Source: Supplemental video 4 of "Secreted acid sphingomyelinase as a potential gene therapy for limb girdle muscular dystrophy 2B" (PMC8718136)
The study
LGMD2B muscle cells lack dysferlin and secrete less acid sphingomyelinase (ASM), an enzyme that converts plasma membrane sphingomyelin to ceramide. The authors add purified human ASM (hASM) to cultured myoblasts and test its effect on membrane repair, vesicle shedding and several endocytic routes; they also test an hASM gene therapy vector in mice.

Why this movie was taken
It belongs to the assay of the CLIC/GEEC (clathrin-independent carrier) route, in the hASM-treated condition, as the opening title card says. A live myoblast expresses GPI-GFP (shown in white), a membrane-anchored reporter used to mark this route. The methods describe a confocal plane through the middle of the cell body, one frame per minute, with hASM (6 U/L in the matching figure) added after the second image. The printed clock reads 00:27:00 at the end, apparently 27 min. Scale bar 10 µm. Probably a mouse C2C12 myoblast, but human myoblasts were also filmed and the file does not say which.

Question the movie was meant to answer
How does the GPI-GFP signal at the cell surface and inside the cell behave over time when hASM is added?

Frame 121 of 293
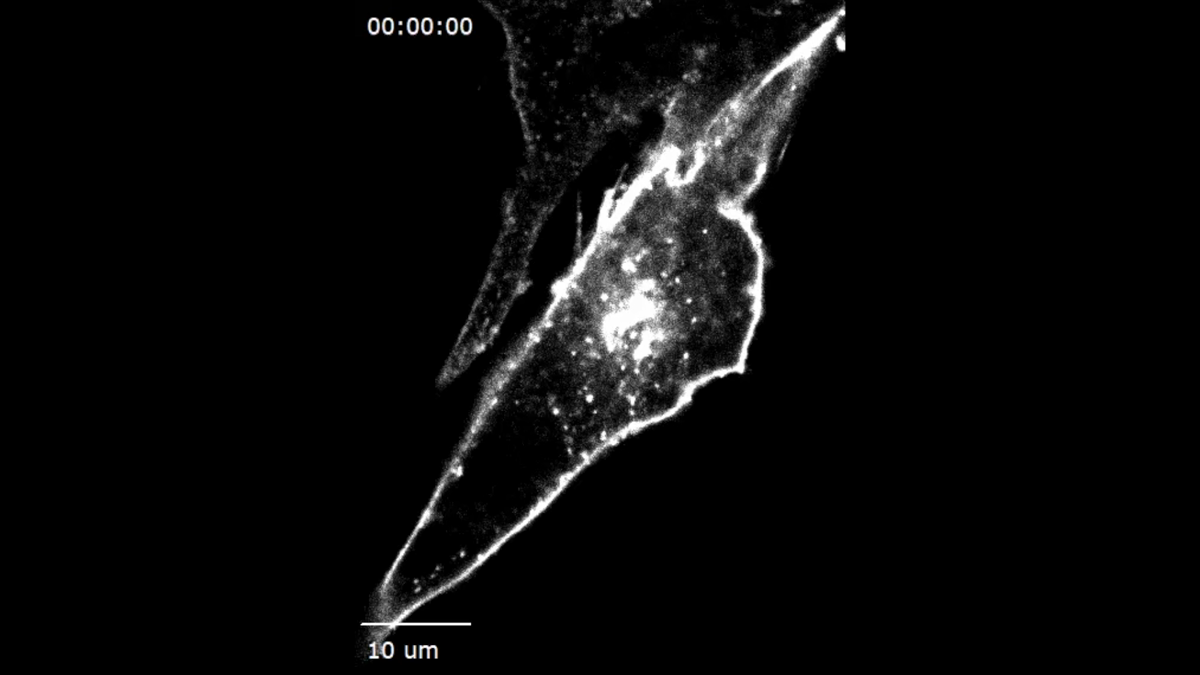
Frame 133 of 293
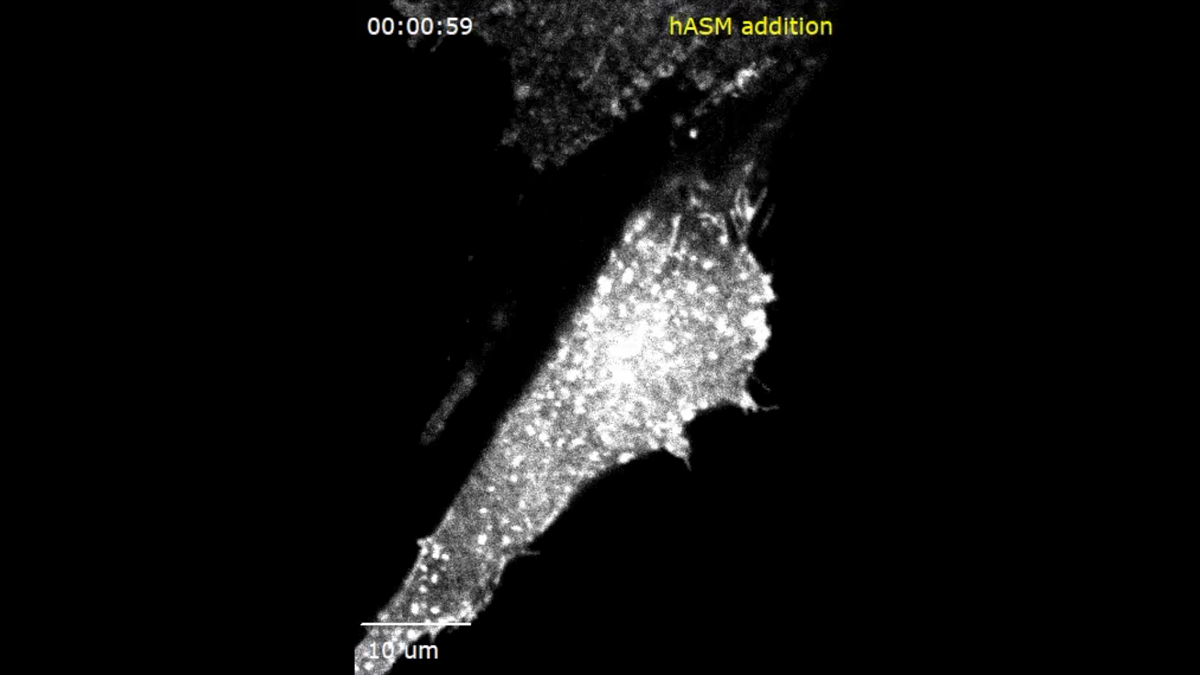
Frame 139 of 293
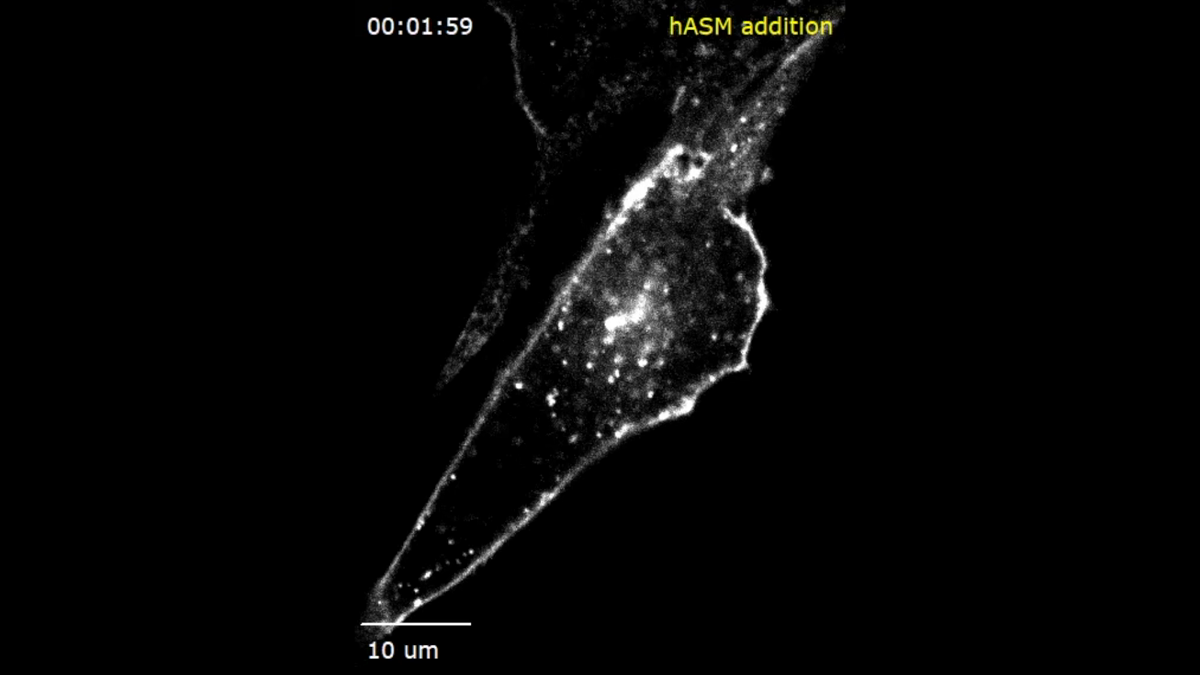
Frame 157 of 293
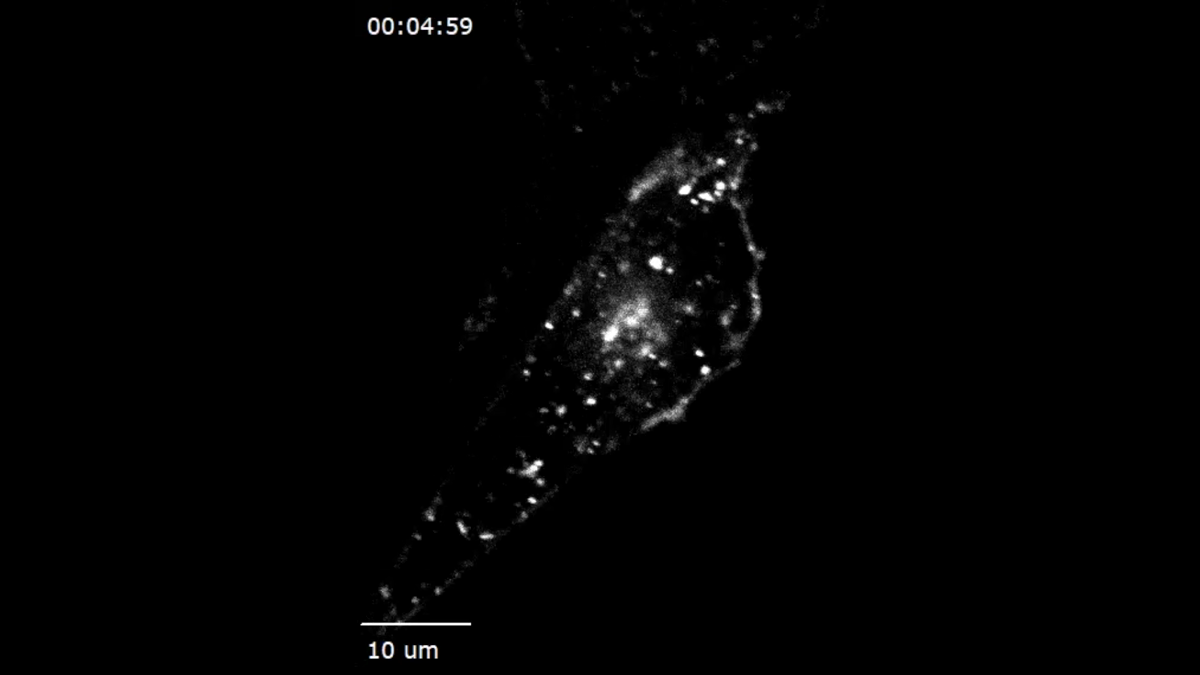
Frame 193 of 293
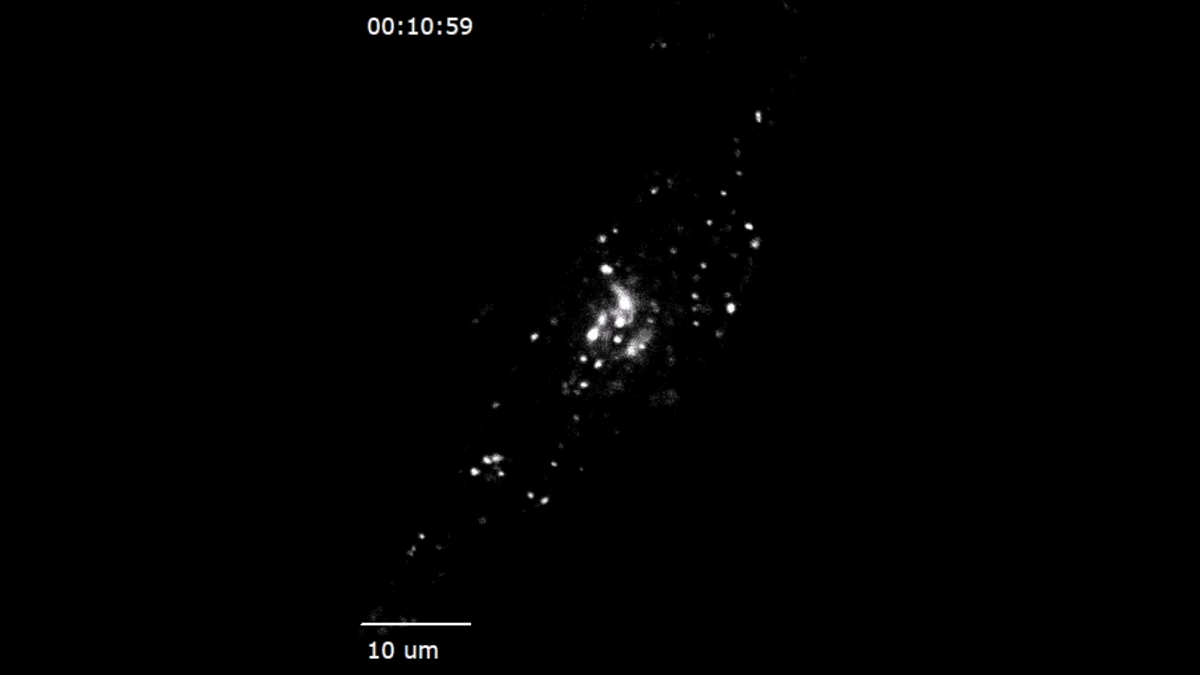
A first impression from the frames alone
Surface GPI-GFP disappears faster than visible compartments gain it, and the neighbour loses its edge without an obvious gain in puncta. The frames show the rim go from nearly continuous at 2 min to scattered spots by about 10 min. The puncta and deep cluster stay bright but gain far less than the rim loses. The neighbour's edge and then its speckles fade over the same period. Pure uptake should move reporter inward. Pure bleaching should dim both pools. A mixture is therefore needed. Removal or silencing at the outer leaflet would clear exposed reporter and spare reporter already inside. Candidates (inference) are shedding of membrane vesicles, cleavage of the GPI anchor by a contaminant or cell phospholipase, and quenching by an acidic enzyme buffer. The brightening of the largest puncta at 5 min still argues that some uptake occurs. Display cut-off could exaggerate the imbalance, especially in the neighbour.

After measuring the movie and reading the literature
Surface marker vanishes faster than inside gains
In the one hASM-treated muscle precursor cell filmed, nearly all visible surface marker disappeared within about eight minutes while the spots inside gained very little in the same optical slice, so loss from the edge cannot by itself be read as uptake.

A protein held on the outside of a cell can leave the surface by going in, by going out, or by going dark. The source assay measures only that it leaves. The tests that would separate these (raw z-stacks, buffer alone, inactive enzyme, GFP in the medium, re-neutralisation) are not available, so what follows shows an imbalance, not its cause, in one of one well-labelled treated cell.

The imbalance is there. From 2 to 8 min the rim's display peak falls from 128 to 3, while the deep cluster falls only from 676k to 418k and the spots rise briefly, then fall. Rim and cluster pixels of equal starting brightness diverge: 109 to 9 against 108 to 67 by 6 min. One bleaching curve or display change cannot do both. In the slice, gross gain is 4-16% of loss in the first two minutes and 1-5.5% by 6 min. A spike-in control shows the measure would have seen a quarter of the loss returned as bright spots, or half of it spread out, but could nearly miss a quarter spread out below the black level.

Several results weigh against a strong reading. The focus jumped at enzyme addition. The cluster also dropped 39% between the first and third images. By late times 98% of pixels are black. The untreated cell shows a slower version, about 2% of rim peak per minute. The dim neighbour loses spots and gains none, but sits too near black to count.

The first reader is right that visible transfer or bleaching alone fails. It does not follow that reporter was released. Carriers of this route are acidic, which dims GFP, and the paper's surface-quench assay shows that hASM raises membrane uptake, though only from about 16% to 23% in 3 min. The paper's own test found no extra vesicle shedding; cleavage and quenching were not tested. I favour faster uptake that is poorly visible (0.45), over removal or silencing (0.25) and imaging effects (0.25).

The paper shows this cell in Figure 2F, plots only bleach-corrected membrane signal and calls its loss internalised. Its mean stops near 0.78, whereas this displayed rim nearly vanishes; reconciling them needs a large hidden baseline or an atypical cell. Nearest opened work, PMC3776555, reports sphingomyelinase-triggered endocytosis without this budget. What is left as new is a narrow caution: in this assay, loss from the edge is not proof of entry.

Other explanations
1. Outward removal or silencing of exposed GPI-GFP (anchor cleavage, proteolysis, small vesicles, quenching) as a major share: about 0.25. For: selective for the exposed pool; little inner gain; neighbour spots fall, none gained. Against: the paper saw no increase in shed cholesterol-labelled particles (158 vs 147) or label loss in 2 min; no GFP spots outside cells here (weak: mid-cell plane, clipped). HEPES medium at pH 7.4 argues against an acid shift (inference). Cleavage and quenching were not tested.
2. Focus shift, bleaching and display cut-off dominate: about 0.25. For: focus jump at t1, cluster falls 39% from t0 to t2, no buffer-only movie, exposure unknown. Against: matched pools diverge; an upright edge should survive modest refocusing (inference); the untreated rim peak falls only about 2% per minute. Spot half-maximum area fell from 86 to 20 pixels, which gives no sign of late blur but is confounded by haze.
3. One bleaching curve or one gain change alone: below 0.05.
4. Complete, full-brightness transfer from rim to visible puncta in this slice: below 0.05 (spike-in).

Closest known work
NEAREST: PMC8718136 (opened), same cell and same surface loss, read as internalisation. Left as new: the comparison of surface loss with internal gain, in 1 cell.
PMC3776555 (passages opened): sphingomyelinase triggers rapid endocytosis and vesicle accumulation, including in C2C12 myotubes; caveolar, bacterial enzyme, no GPI-GFP budget in passages read.
PMC2728541 (passages opened): GEEC-like pinosomes are mildly acidic and ammonium dequenches probes; fly cells, no sphingomyelinase.
PMC10216265 (passages opened; abstract): GPI-anchored proteins can leave cells by cleavage or in vesicles; no sphingomyelinase link in passages read.
PMC12406644 (passages opened): raising sphingomyelin raises surface GPI-anchored proteins in neurons; converse direction.
PMC5576486 (abstract only): GDE3 cleaves and releases a GPI-anchored receptor.
PMC4814109 (abstract only): lysosomal proteases cut surface proteins during repair.

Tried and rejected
Single rescaling or bleaching curve for both pools: rejected. Spliced frames: repeats are exact; only the focus-shifted t1 image is odd and was left out of the t2-onward measures. GFP particles outside cells: none from t5 on, weak test. Neighbour as a clean second cell: it dims faster than equally bright rim pixels (72 to 17 vs 74 to 33 by t4), but lies near the black level, and shift estimates for its tail disagree (12, 3, 14 px), so motion is unresolved and it is not decisive. Cluster drifted about 8-12 px by t6-t10, which lowers its fixed-pixel values and works against the contrast I report. Searches for sphingomyelinase with release or uptake of GPI proteins gave no direct match.

